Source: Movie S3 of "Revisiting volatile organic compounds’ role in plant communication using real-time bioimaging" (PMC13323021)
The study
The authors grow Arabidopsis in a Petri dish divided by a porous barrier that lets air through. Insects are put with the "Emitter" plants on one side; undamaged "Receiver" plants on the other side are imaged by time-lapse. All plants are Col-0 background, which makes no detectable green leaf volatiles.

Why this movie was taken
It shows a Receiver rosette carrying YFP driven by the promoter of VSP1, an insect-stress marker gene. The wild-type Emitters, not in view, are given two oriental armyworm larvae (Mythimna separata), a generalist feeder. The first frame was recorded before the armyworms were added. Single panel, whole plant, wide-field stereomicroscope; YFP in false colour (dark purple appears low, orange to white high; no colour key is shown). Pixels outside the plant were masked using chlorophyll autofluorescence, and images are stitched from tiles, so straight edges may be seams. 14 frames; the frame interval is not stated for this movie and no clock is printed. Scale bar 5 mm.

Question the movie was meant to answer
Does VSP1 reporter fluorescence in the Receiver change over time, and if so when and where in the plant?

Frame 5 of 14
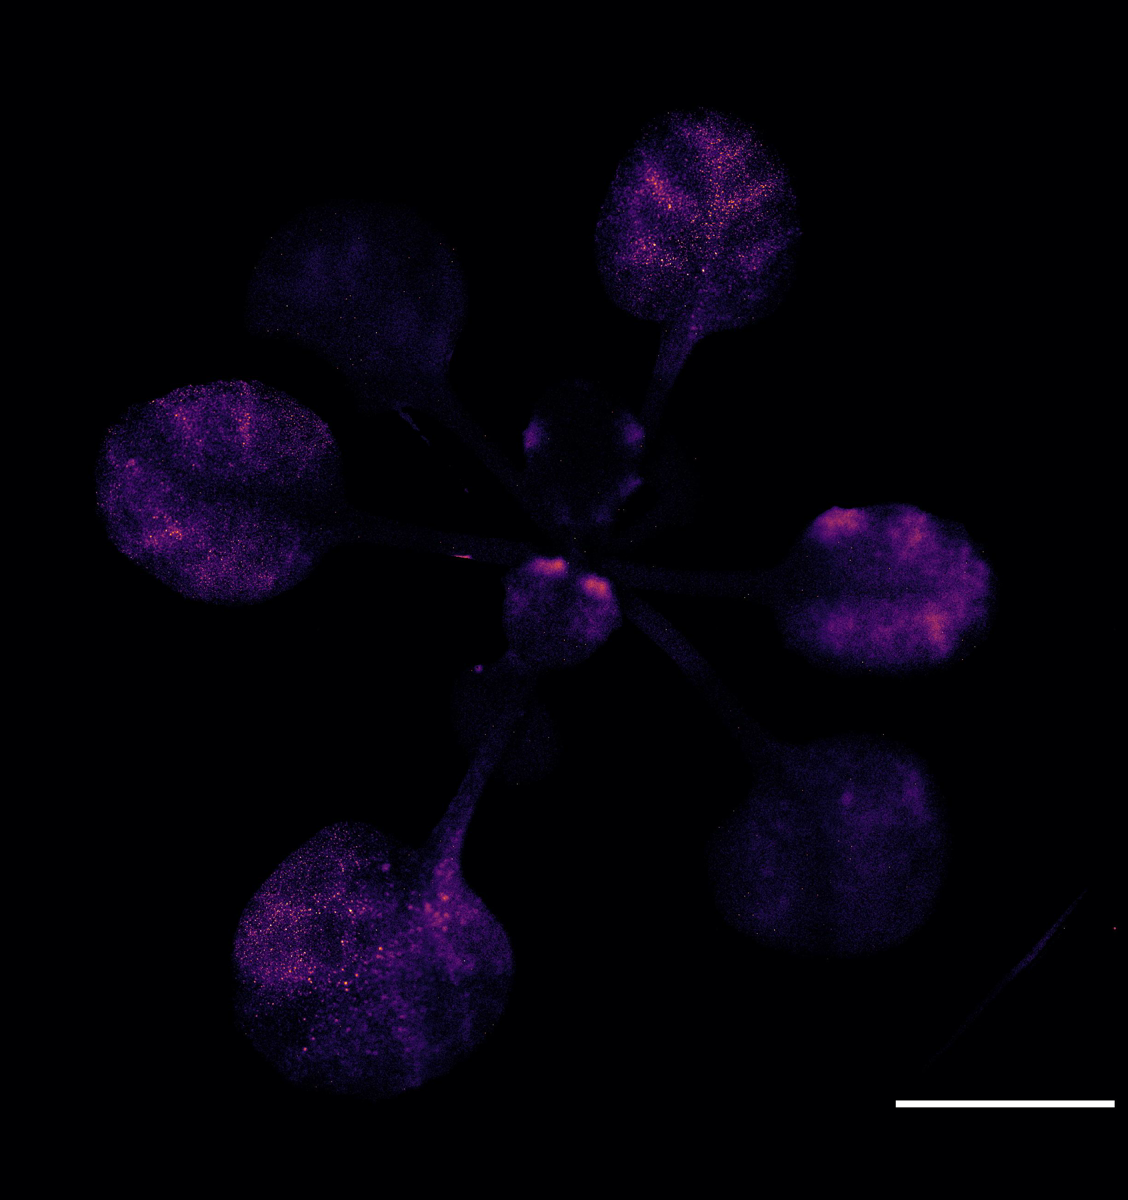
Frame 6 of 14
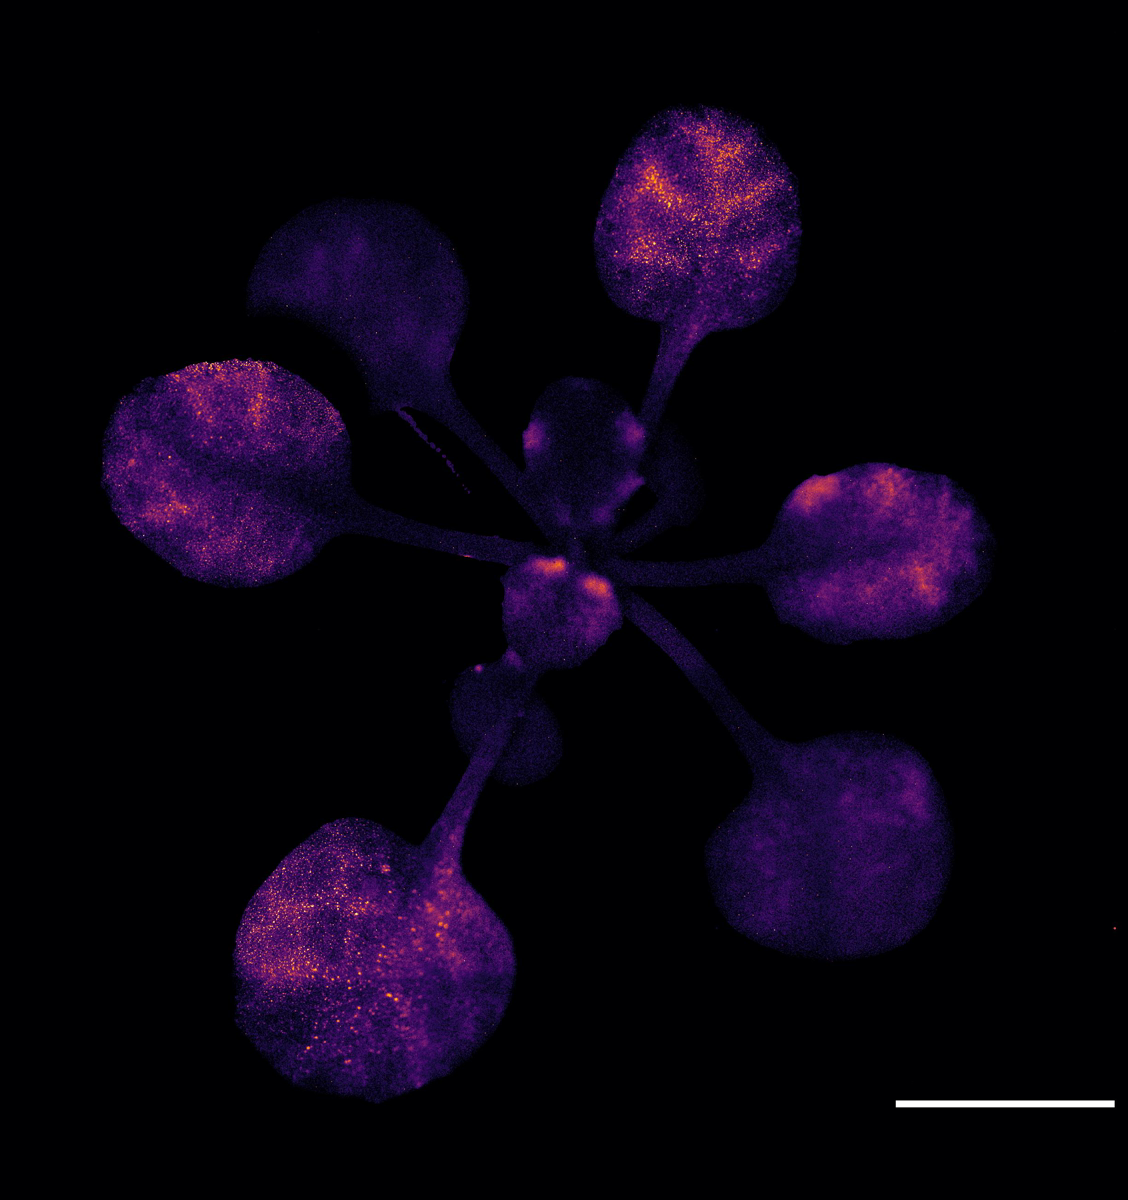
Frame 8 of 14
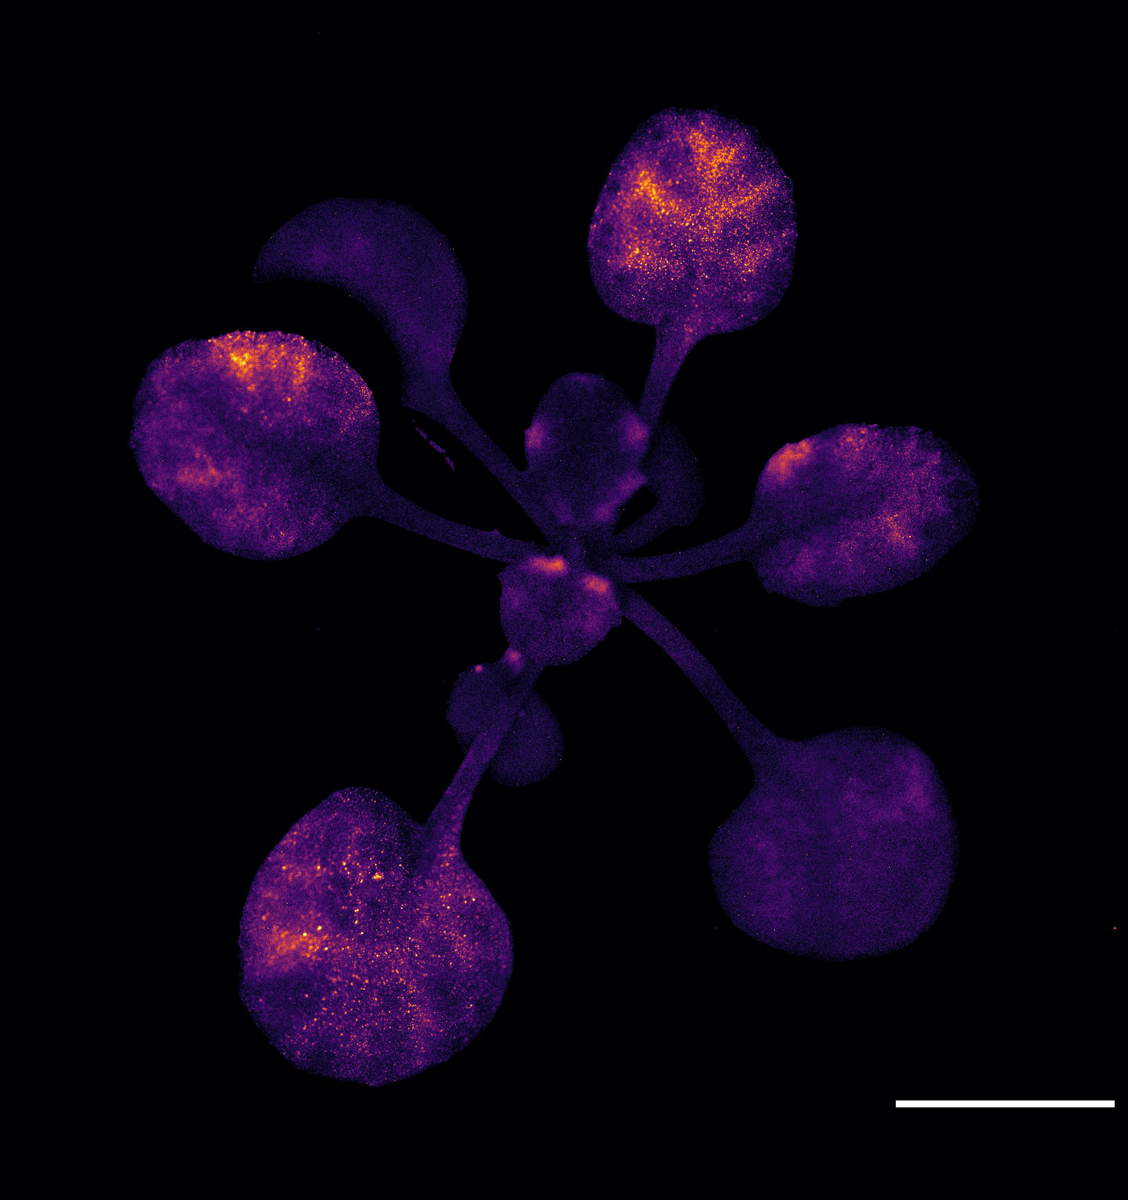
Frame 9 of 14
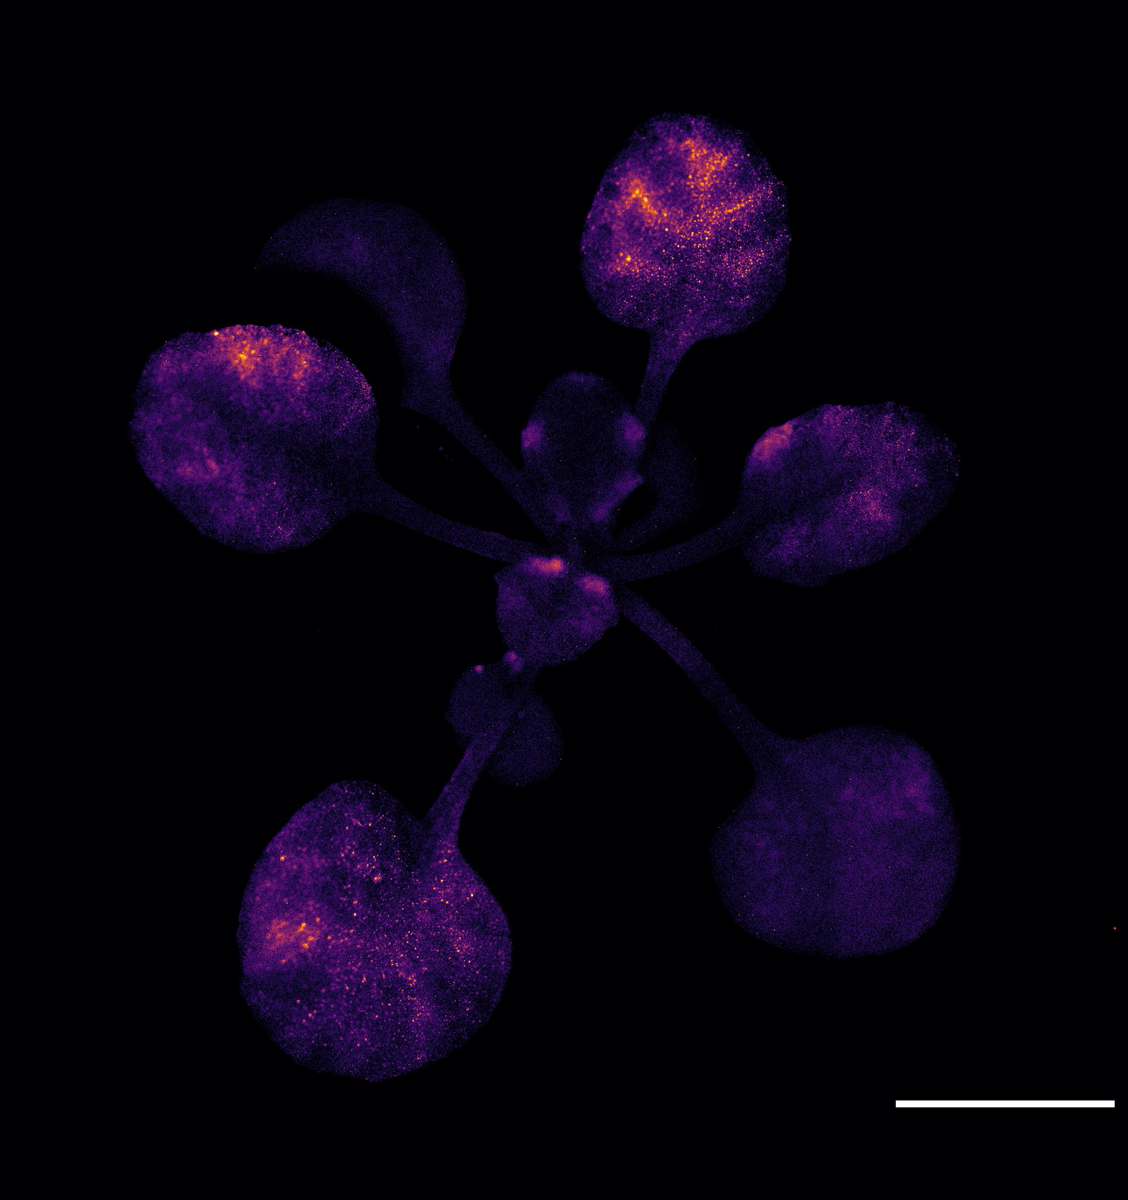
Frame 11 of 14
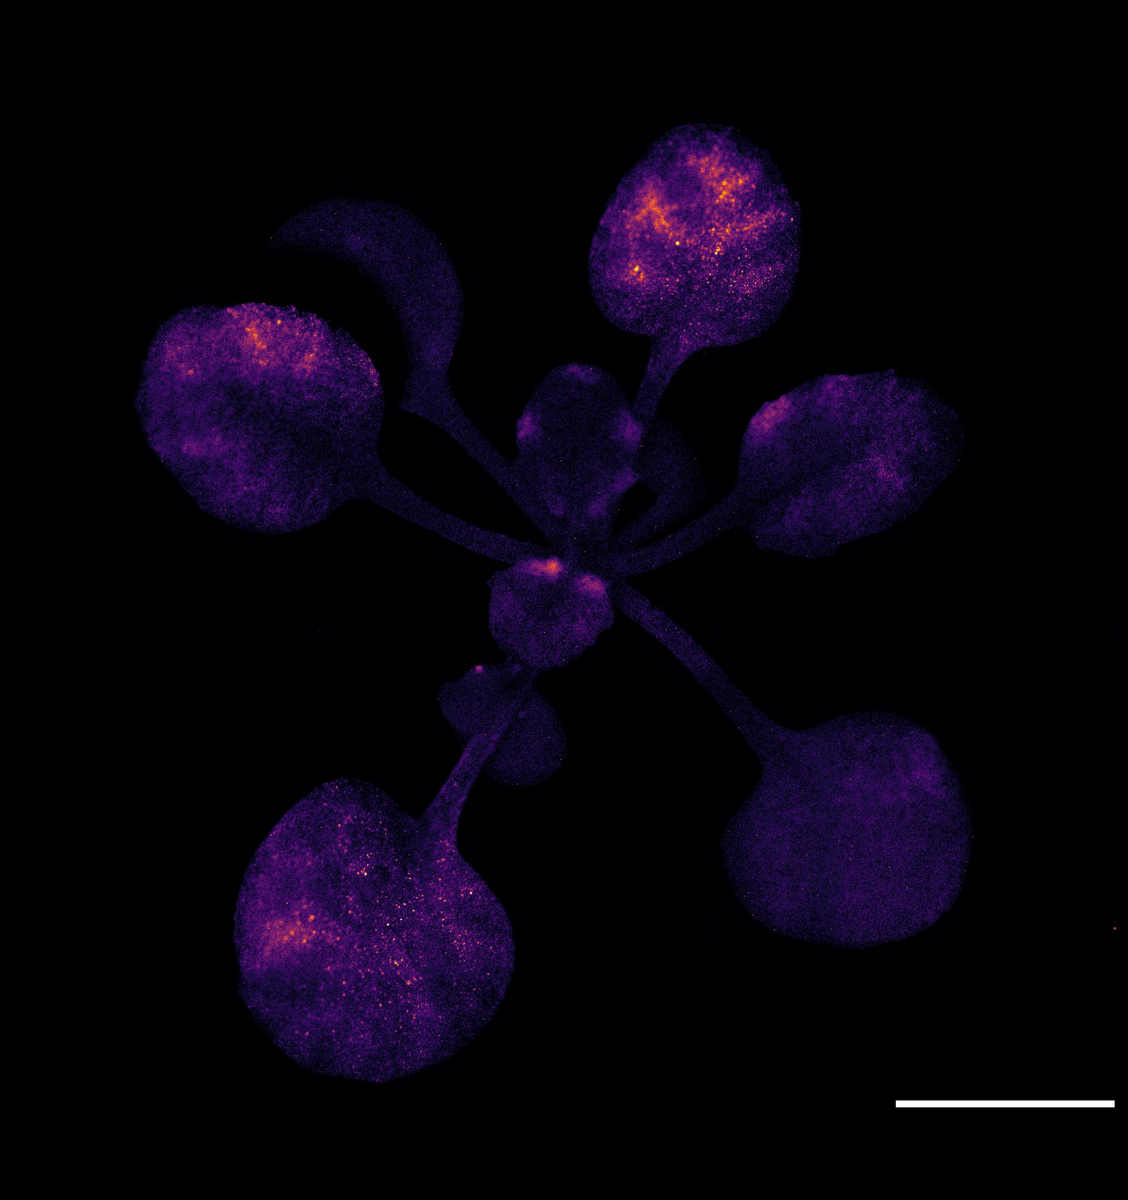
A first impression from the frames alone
Near-symmetric marginal sites switch on in a young leaf whose centre stays dark. Seen: two spots appear at matching positions on opposite margins by frame 4, with further weaker sites nearer the base, and they stay fixed to the leaf while its centre remains near baseline. The mirror arrangement argues against random exposure, debris or a tile seam. Established: leaf teeth and hydathodes form at regular marginal positions and are auxin maxima. Inference: these sites are gates for jasmonate output, either because volatiles or guttation fluid enter there or because the cells are developmentally primed.

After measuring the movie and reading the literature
Paired margin spots light in a young leaf
In one young leaf of one plant sharing air with caterpillar-damaged neighbours, a defence-gene reporter lit at matching spots on the two edges and near the base before the middle; two of these spots sit on visible bulges or teeth, but whether airborne signals caused them or entered there is untested.

The causal tests are missing: there is no hydathode marker, jasmonate mutant or stage-matched clean-air movie. What follows is one leaf of one plant, and discrete mid-margin pairs appear in 0 of 2 other reporter movies opened.

Within that leaf the observation is sound. In display units recovered from the colours, left and right edge sites rise together: about 5 and 4 in frame 3, 23 and 23 in frame 4, 47 and 42 in frame 5, peaking near 81 and 72 in frame 8 before fading. The centre stays at 1.2-1.4 in frames 4-5. Three basal sites are detectable in frame 4, and the tip passes threshold only at frame 6. The sites travel with the leaf, and steps inside it are too small for a seam.

Several measurements narrow the claim. Background is clipped early, hiding true onset. Everything, petioles included, brightens between frames 5 and 6, suggesting an imaging or correction change; the pair precedes it. The leaf is not first in the plant: the smallest leaf's base and the right leaf cross threshold at frame 3, and three older leaves cross at frame 4 together with the pair.

Tooth identity is supported at two of five sites. The left signal lies 1-9 pixels from a small outward bulge in frames 6-14, better than shifted outlines in 8 of 9 frames, though these are repeats of one site and the bulge is only 2-4 pixels. One basal site lies on an obvious tooth. A petiole hides the right outline.

Volatile causation is uncertain. In Fig. S1, a toothed young leaf of the no-insect plant is dark at its teeth, but smallest-leaf bases glow at 0 h, so the basal part can occur without insects. The plant exposed to glr-mutant Emitters shows no visible spots. Neither is matched for stage or scale. Movie S2's toothed leaf lights across its flanks instead.

I favour local developmental competence, at about 60%; jasmonate dependence is inferred from VSP1's known regulation. The gate idea is unsupported: entry was never measured, and related imaging favours stomata.

The source prints the dots in Fig. 1d but does not describe them, and its leaf averages use fully developed leaves. Other promoters are known to be active in hydathodes. What is new is a defence reporter at these sites in one Receiver leaf; the original reporter papers were not found, so earlier description remains possible.

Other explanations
1. Insect-independent developmental onset, or response to illumination/handling (about 22%). For: the no-insect plant has bright spots at the smallest leaf bases/apex at 0 h, and S1 has basal spots in frame 1, although moths were already present there; each image uses 5 s YFP excitation plus white flashes. Against: dark teeth in that control leaf and no visible spots in the glr-Emitter plant.
2. Entry of volatiles or guttation fluid at hydathodes (about 10%). For: position only. Against: entry was not measured; three older leaves light in broad patches in the same frame; related imaging supports stomatal entry for green leaf volatiles.
3. Optical/processing artefact: thick or curled edge, overlap, shading correction (about 6%). For: petiole behind the right spot; global step at frame 6. Against: spots precede the step, the left spot has no overlap at the spot itself, steps inside the leaf are small.
4. Debris or droplets (about 2%). Against: paired, graded, leaf-fixed; the actual debris speck near (480,668) is small, sharp and present early.

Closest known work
Nearest for this pattern: PMC13323021 (opened), which prints the same plant without describing the spots. New beyond it: the measured paired sites, their within-leaf order and the bulge match, in 1 leaf.
Nearest for the place: PMC12233906 (opened, passages): SUT1 promoter-GUS is stronger in hydathodes. Same kind of site; different gene, pathogen immunity, no airborne signal.
Nearest for the reporter: PMC6897264 (opened, passages): OPR3 promoter-YFP induced by MeJA, wounding and caterpillars; direct damage or treatment; my search in it gave no margin or hydathode passage.
PMC10582025 (opened, passages): volatile-triggered calcium and JA-related transcripts in Receivers, uptake via stomata; different readout and volatiles.
Abstracts only: PMC6278229 (PLC7 promoter in hydathodes), PMC4949643 (auxin patterning of leaf margins), PMC4986951 (auxin raised at serration tips in a mutant), PMC9730813 (GLR3.3/3.6 systemic defence).
No paper found with a VSP1 or jasmonate reporter at teeth of Receivers, but the original VSP1-YFP papers did not appear in the searches, so earlier description is not excluded.

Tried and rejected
Rejected: seam (1-2 units v 22+), debris, a purely global brightness step (it comes at frame 6, after the spots). Also rejected: that the young leaf or its teeth respond first in the plant. The first outline fit included rows touched by a petiole; repeated without them, where the match held but one frame was p 0.10-0.12 and one separation was 9 px. A third threshold in a check was not completed because the script stopped. Right mid-margin tooth: not testable. Discrete pairs in S1 and S2: not found. Frame interval: not determined.

